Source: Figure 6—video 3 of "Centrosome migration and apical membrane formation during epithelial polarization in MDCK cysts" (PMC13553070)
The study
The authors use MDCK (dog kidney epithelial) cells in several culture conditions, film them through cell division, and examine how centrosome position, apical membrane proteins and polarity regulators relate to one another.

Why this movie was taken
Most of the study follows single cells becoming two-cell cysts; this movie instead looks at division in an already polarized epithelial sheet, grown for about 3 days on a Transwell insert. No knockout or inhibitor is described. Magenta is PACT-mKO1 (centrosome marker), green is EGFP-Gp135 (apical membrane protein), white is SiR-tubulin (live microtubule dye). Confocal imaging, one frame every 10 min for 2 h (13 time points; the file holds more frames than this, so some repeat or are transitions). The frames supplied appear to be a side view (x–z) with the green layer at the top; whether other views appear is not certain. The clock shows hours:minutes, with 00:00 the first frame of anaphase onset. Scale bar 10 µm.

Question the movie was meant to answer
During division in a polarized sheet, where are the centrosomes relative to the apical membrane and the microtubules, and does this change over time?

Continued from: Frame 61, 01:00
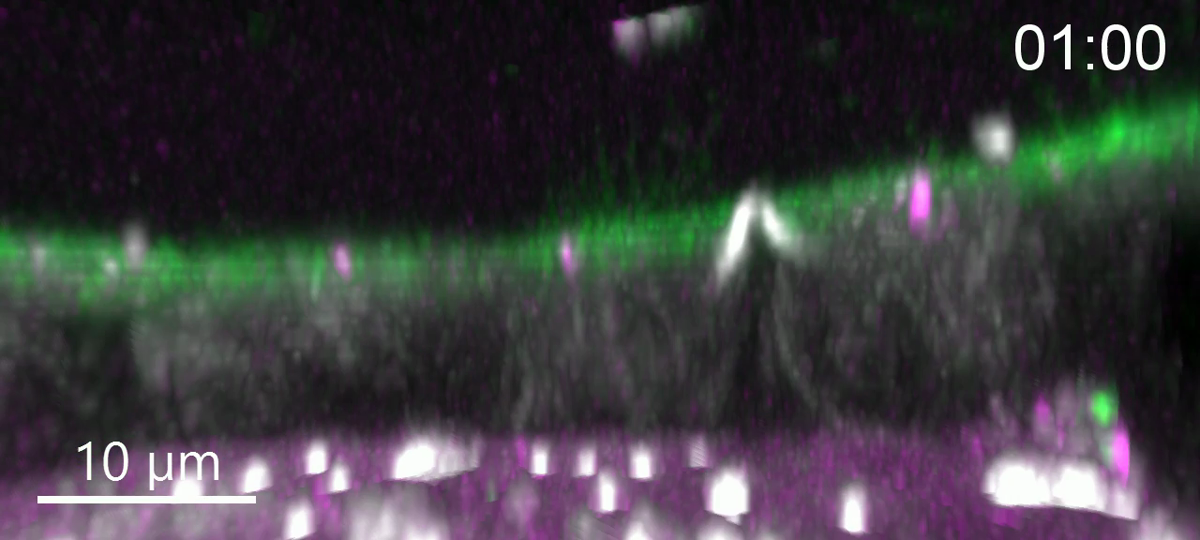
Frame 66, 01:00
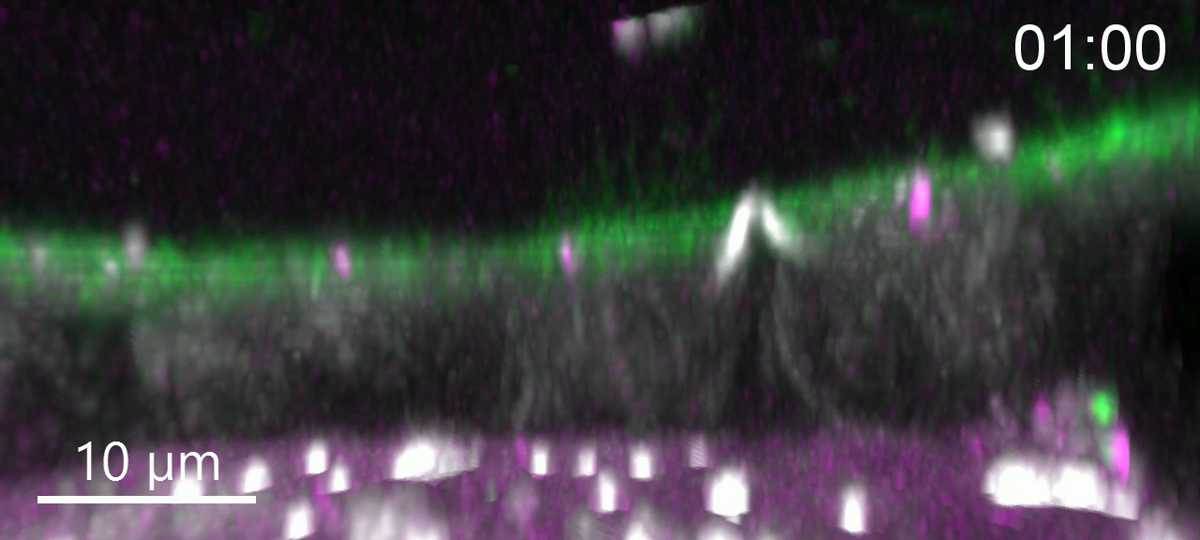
The daughters have not changed, because this is the 01:00 time point still on screen, so the pause in inward centrosome movement still rests on two 10-minute steps.

The held view does show the bridge's geometry. The tip of the tubulin arch reaches the outer edge of the Gp135 layer, while its arms descend 2–4 µm into the two daughters. The presumed midbody therefore sits at the free surface, where cutting both arms would leave a remnant outside the sheet, like the tubulin body on the neighbouring surface. The centrosomes, 7.5–8.5 µm away, are not at the arms' ends, so the bridge microtubules are probably surviving central-spindle bundles rather than centrosomal arrays.

Faint Gp135 wisps rise up to about 3 µm above the daughter with the docked centrosome. They could be microvilli, where podocalyxin is normally enriched, though blur in depth may lengthen them.

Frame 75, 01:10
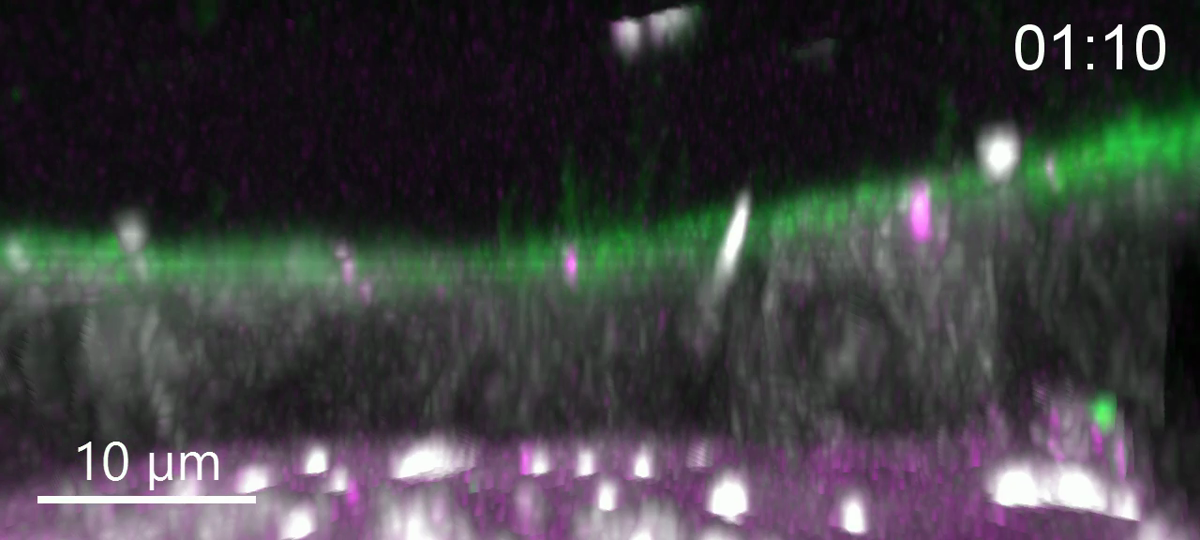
The bridge between the daughters has probably been cut on one side. The arm entering the daughter with the lagging centrosome has vanished, leaving one tilted tubulin rod, about 4 µm long, whose tip still reaches the free surface and whose faint tail descends into the daughter with the docked centrosome. In MDCK cells usually only one arm is cut, and the uncut one persists as a thin membranous stalk holding the midbody remnant (PMC7873843). A single cut could therefore already have separated these daughters, although the missing arm may have left this slice and membrane is not visible here.

The centrosomes did not respond visibly. They remain about 16 µm apart, each roughly 8 µm from the rod's tip, and the lagging one's sinking of about 0.8 µm matches that of the nearby surface. Losing the bridge arm has therefore not released or drawn them inward. Beneath the lagging centrosome, tubulin strands now run more clearly toward the base around a dim, probably nuclear region, supporting a returning interphase array, though not proving they originate at the centrosome.

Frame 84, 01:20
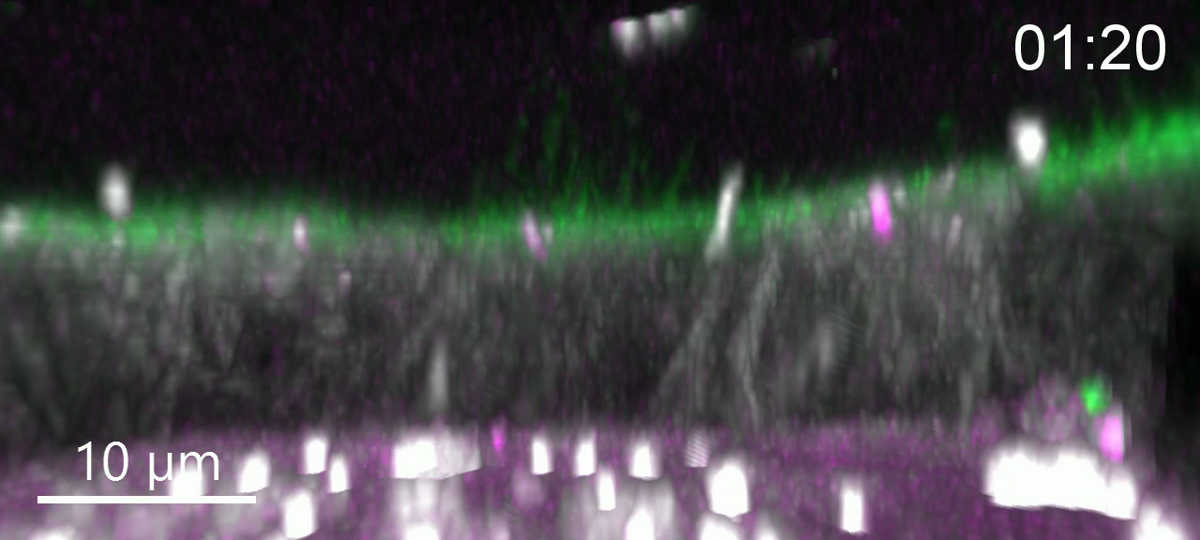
The presumed bridge between the daughters is probably being dismantled further. The tubulin rod has dimmed and lost the tail that entered the daughter with the docked centrosome, leaving a piece about 4 µm long that spans the Gp135 layer and projects above it. This fits loss of microtubules from the second arm, but a long strand starts close beneath the rod, and an unlabelled membrane stalk would not be seen. That strand and its partner diverge toward the base, probably as apicobasal microtubules on either side of the new lateral contact.

Both centrosomes hold their apical positions. The first-docked one's centre lies within the Gp135 layer; the lagging one still overlaps the layer's underside, its centre about 1.3 µm below the middle of Gp135, as it has been since 00:50. They still do not converge. Both moved about 1.7 µm the same way, one toward the rod and the other away, staying about 16 µm apart. Sheet drift probably contributes, as the nearest neighbour's spot shifted likewise.

The epithelium is about 1–1.5 µm taller around the docked daughter. Its Gp135 is no stronger than before, but more wisps rise above it, consistent with microvilli, though a changed slice could contribute.

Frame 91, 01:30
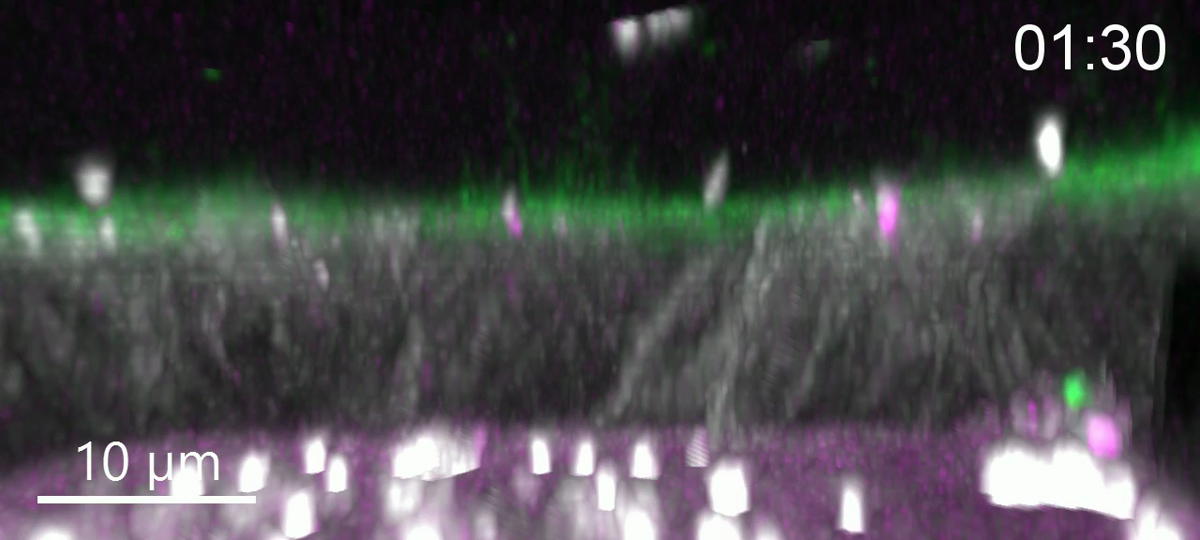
The presumed midbody has probably been left as a remnant on the free surface, with no microtubule link to either daughter. The tubulin rod has shortened from about 4 to 2 µm and now lies mostly on the outer side of Gp135, resembling the tubulin bodies on neighbouring surfaces. About 2 µm of tubulin-poor space separates it from the apicobasal strands below, so the remaining connection I left open is less likely. Abscission is probably complete on at least one side; a microtubule-free membrane stalk, as often tethers remnants in MDCK cells (PMC7873843), would not show here.

The centrosomes stay apical but still do not gather at the midbody site. The first-docked one rose about 0.8 µm together with the Gp135 surface and moved 1 µm outward, while its sister barely shifted, widening their separation to about 17 µm. Tubulin now caps the apical end of the first centrosome's PACT spot, more clearly offset from it than at 01:20, which could be an early cilium or merely overlapping apical microtubules. The Gp135 wisps are fainter, so the extra microvilli suggested earlier may not be a sustained change.

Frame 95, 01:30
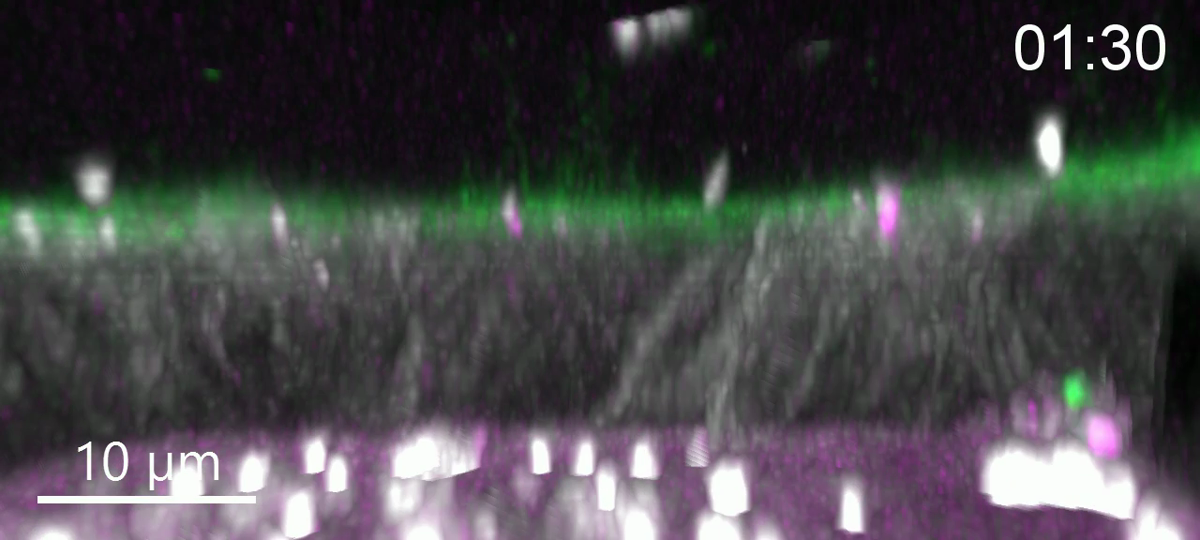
The daughters have not changed, because this is the 01:30 time point still on screen. The loss of the bridge therefore remains a single observation, and the tubulin cap on one centrosome is clearly separate from PACT only here.

The held view does sharpen the comparison between the daughters. In the first-docked one, the tubulin cap is about 1.5 µm long, continues the tilt of the PACT spot, and reaches the outer part of the Gp135 layer. A flanking cell has a similar tubulin rod with faint PACT at its base. That arrangement is what a short cilium on a docked centriole would look like, although apical microtubules or a small offset between the channels could imitate it. The sister's PACT spot also has tubulin over its upper half, but not as a separate cap continuing beyond it, so the asymmetry is one of shape rather than presence. In other mammalian cells, the daughter inheriting the older centriole forms its cilium first (work cited in PMC3491994), so this asymmetry could reflect centriole age, but nothing here marks age or cilia. A true cilium should persist and lengthen with its centrosome.

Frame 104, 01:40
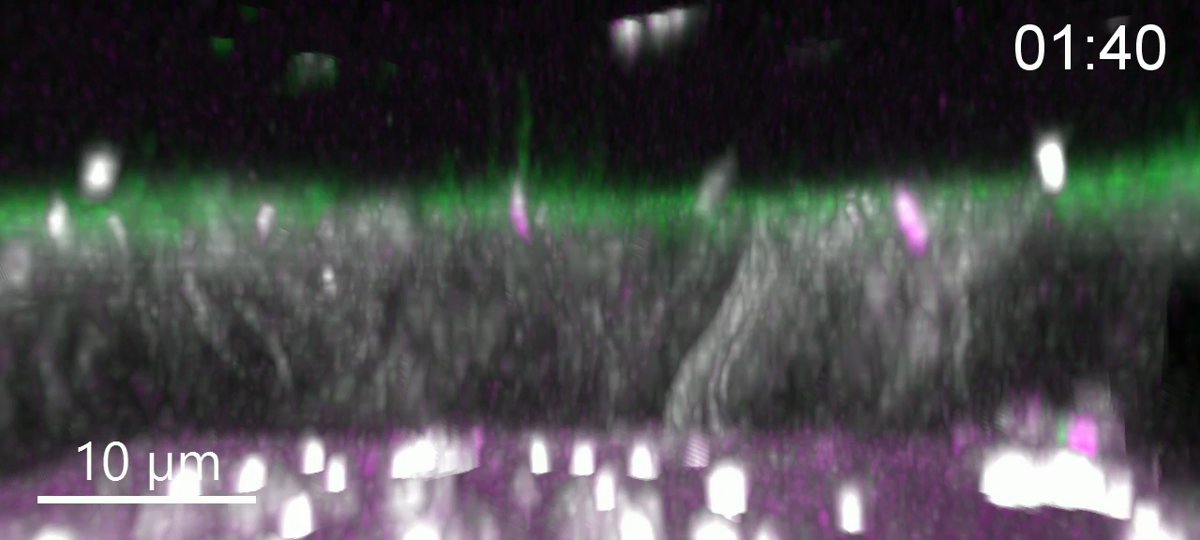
The first-docked centrosome keeps its tubulin cap, which is now slightly longer, making an early cilium more plausible. The cap stays aligned with PACT and its tip reaches roughly 0.4 µm farther from the centrosome than at 01:30, passing the outer part of the Gp135 layer. A Gp135 thread rises about 4 µm directly above it, as a similar one did at 01:10 before the cap was distinct. Because tubulin stops near the thread's base, a long microvillus or membrane protrusion is likelier than an axoneme running its full length.

The sister centrosome stays apical, tilted and with more overlapping tubulin, and moved about 1 µm outward. The pair is now about 18 µm apart, each roughly 9 µm from the dimmer midbody remnant, which has stayed on the free surface.

Apicobasal microtubules in the sister's daughter have gathered into a stronger bundle near the new lateral contact. Its apical end lies about 7 µm from that centrosome, suggesting non-centrosomal organization. In polarized MDCK cells, most apicobasal microtubules originate at the centrosome but are then anchored at apical sites near the junctions (PMC5356440). A changed slice could contribute.

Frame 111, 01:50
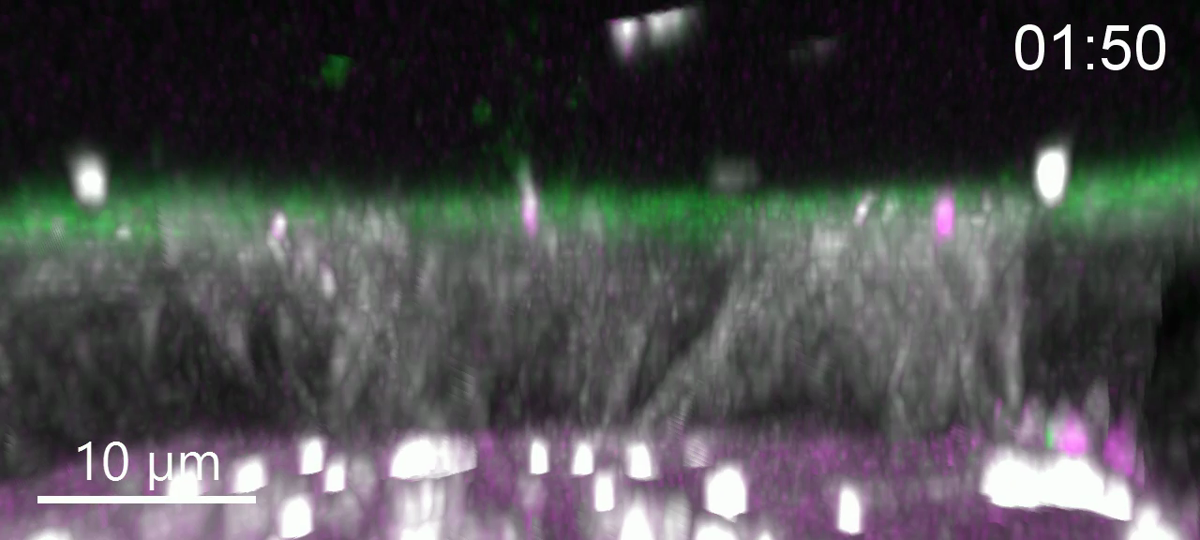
The first-docked centrosome is probably growing a short cilium. Its tubulin cap has stayed aligned with PACT through a third time point, looks slightly longer (about 2 µm), and now projects beyond the Gp135 layer. The Gp135 thread above it is fainter, reduced to a tapering tail over the cap and a few specks, so membrane still extends from the same place. The sister centrosome remains apical without a distinct cap, having turned upright and lost much of the tubulin overlap seen earlier.

The centrosomes continue to part, now about 19 µm. Neighbouring apical structures and the midbody remnant shifted about 0.7–0.9 µm in the sister's direction, but the sister moved about 1.5 µm. A tubulin strand along its daughter's outer side lies about 2 µm farther out, consistent with that daughter spreading, though the slice may differ.

The microtubule bundle near the daughters' contact has loosened and dimmed, so its strengthening was not sustained. The remnant lies flat and faint above Gp135 that now looks continuous beneath it, further supporting completed abscission.

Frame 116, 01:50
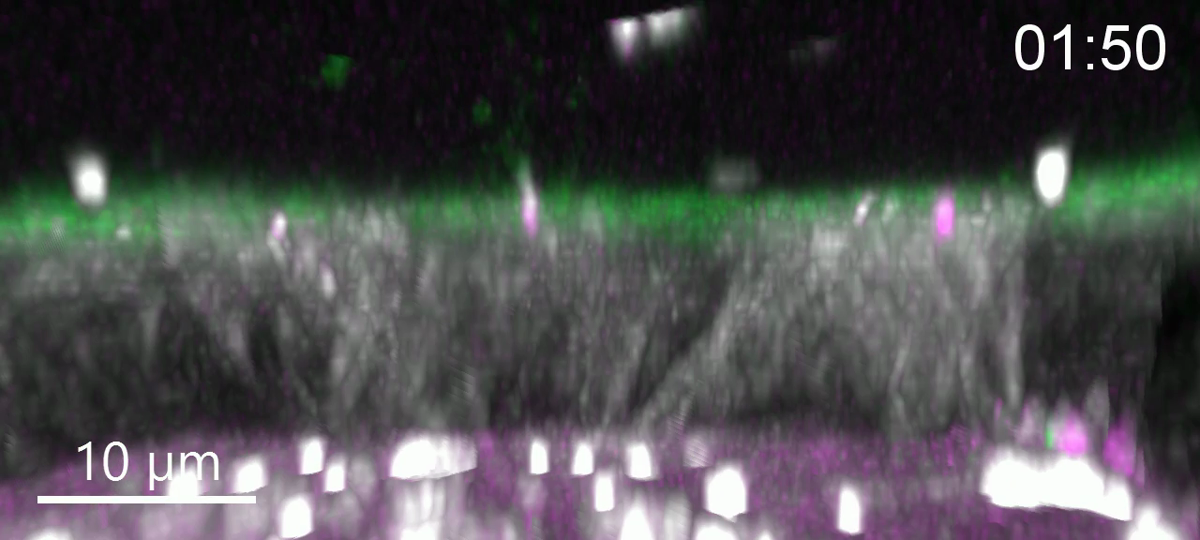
The daughters have not changed, because this is the 01:50 time point still on screen. The case for a cilium on the first-docked centrosome still rests on three time points.

The held view does show that apical docking has not brought Gp135 to a peak at the centrosomes. Gp135 is strongest from the first-docked centrosome's inner side to beneath the midbody remnant, and thin over the sister, although both PACT spots sit at similar depth within the layer and about 9.5 µm from the remnant. Centrosome position alone therefore does not predict local Gp135 abundance here, though the slice may cut the two surfaces unequally.

An oblique tubulin strand leads from the base to just below the remnant, probably following the new lateral contact. If so, and if the outermost strand marks the sister's far border, its centrosome lies nearer the neighbour than the new contact, again arguing against lasting attraction to the division site.

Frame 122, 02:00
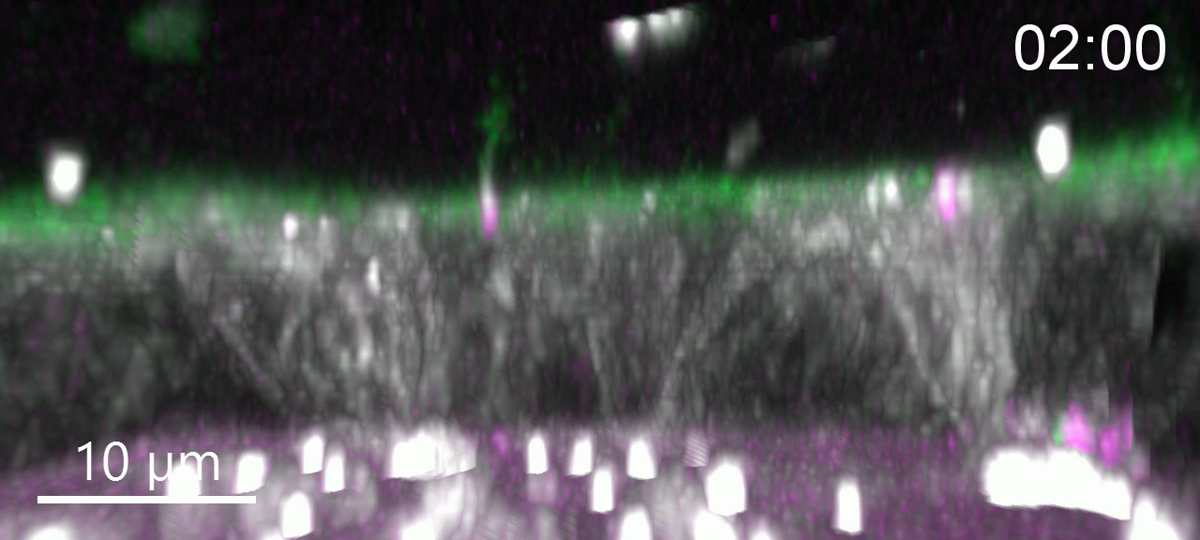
Both daughters' centrosomes end the two hours apically docked, still farther apart rather than gathered at the division site. The first-docked PACT spot moved about 1.8 µm outward, widening the pair to about 21 µm. Its sister rose about 0.7 µm, but so did the surface and the nearby tubulin body, so the sheet probably lifted it. The midbody remnant now stands just clear of the outer side of Gp135, with a narrow unlabelled gap beneath, so it is either detaching or held by something unlabelled.

The tubulin cap travelled with the first-docked centrosome at unchanged length, strengthening the case for a cilium. A Gp135 thread about 4 µm long extends from its tip; it could be ciliary membrane or an adjoining microvillus. In other MDCK work, newly made podocalyxin is delivered around the base of the primary cilium before spreading (PMC12497838), so apical membrane beside a new cilium is a plausible source. Tubulin now overlaps the sister's apical end strongly, possibly an early cap, but it does not project past the layer and lies beside other tubulin spots.

In the sister's daughter, microtubules arch over a dim, probably nuclear region and bundle strongly along the outer side beneath its centrosome, fitting a rebuilt interphase array, although a changed slice may contribute.

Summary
In polarized MDCK epithelium, mitosis borrows the centrosomes as spindle poles, and the daughters must then return them to the apex. At 00:00 the poles lay about 16 µm apart and 3–6 µm below Gp135, with the spindle nearly parallel to the sheet. By 00:10 the cell was in cytokinesis, its poles about 20 µm apart, and its presumed midbody formed under an apical notch while Gp135 persisted. From 00:10 to 00:40 the centrosomes closed to about 13 µm. They met the apical membrane differently: one rose about 1.5 µm by 00:20, then held its height while the surface sank about 2 µm onto it by 00:50; the other climbed about 3 µm between 00:20 and 00:50, when its upper end also overlapped Gp135. The inward movement did not last: the pair separated to about 21 µm by 02:00. The tubulin bridge lost one arm at 01:10 and its remaining microtubule link by about 01:30, leaving a remnant outside Gp135. Apicobasal microtubules became prominent, consistent with interphase recovery, but tubulin signal rose about fourfold here and about threefold in neighbours, so dye uptake probably explains much of it. Gp135 faded to less than half across the view, probably mainly by bleaching, so its dimming does not show loss of apical membrane.

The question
The movie answers this partly: clearly for centrosome depth in one division, less so for microtubules. At 00:00 both centrosomes lay well below the apical membrane, beside spindle tubulin. At 00:20 they were still beneath Gp135, while the brightest tubulin was the apical midbody bridge between them. By 00:50 both overlapped the Gp135 layer, one more deeply, and they remained there to 02:00. Gp135 therefore stayed apical throughout, without needing centrosomes beside it. The centrosomes never gathered at the midbody. In the same study's film of a Matrigel-cultured pair, where the apical domain forms anew between the daughters, the centrosomes instead closed from about 16 to 8 µm in projection between 00:10 and 00:30; lasting convergence may thus depend on where the apical membrane is. Ten-minute intervals, sheet drift and a side view leave exact paths, microtubule attachments and forces unresolved.

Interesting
1. The midbody remnant stayed at the free surface, and neighbours carried similar tubulin bodies. In MDCK cells most remnants stay tethered by a stalk and are proposed to move to the centrosome and supply ciliary membrane (PMC7873843). Here the remnant remained roughly 9 µm or more from both centrosomes while a cap appeared on one. I am fairly confident of its location, less of its identity. Label MKLP1 or CEP55 with a membrane marker and follow the remnants for longer.

2. The first-docked centrosome carried a tubulin cap that lengthened slightly, from about 1.5 to 2 µm, between 01:30 and 01:50 and persisted to 02:00. Its sister had overlapping tubulin but no separate projection. Unequal cilium regrowth, perhaps reflecting centriole age, is plausible; confidence is moderate for a cilium and low for age. Image ARL13B with a mother-centriole age marker across many divisions.

3. Both centrosomes reached the apical membrane while the presumed bridge was intact, and bridge loss was not followed by convergence. Docking may be independent of abscission, and part of it may come from the surface sinking rather than centrosome transport. Confidence is moderate, from one pair. Delay abscission by perturbing ESCRT-III and measure docking; separately, inhibit dynein or actomyosin acutely after anaphase, tracking height against both filter and apical membrane.

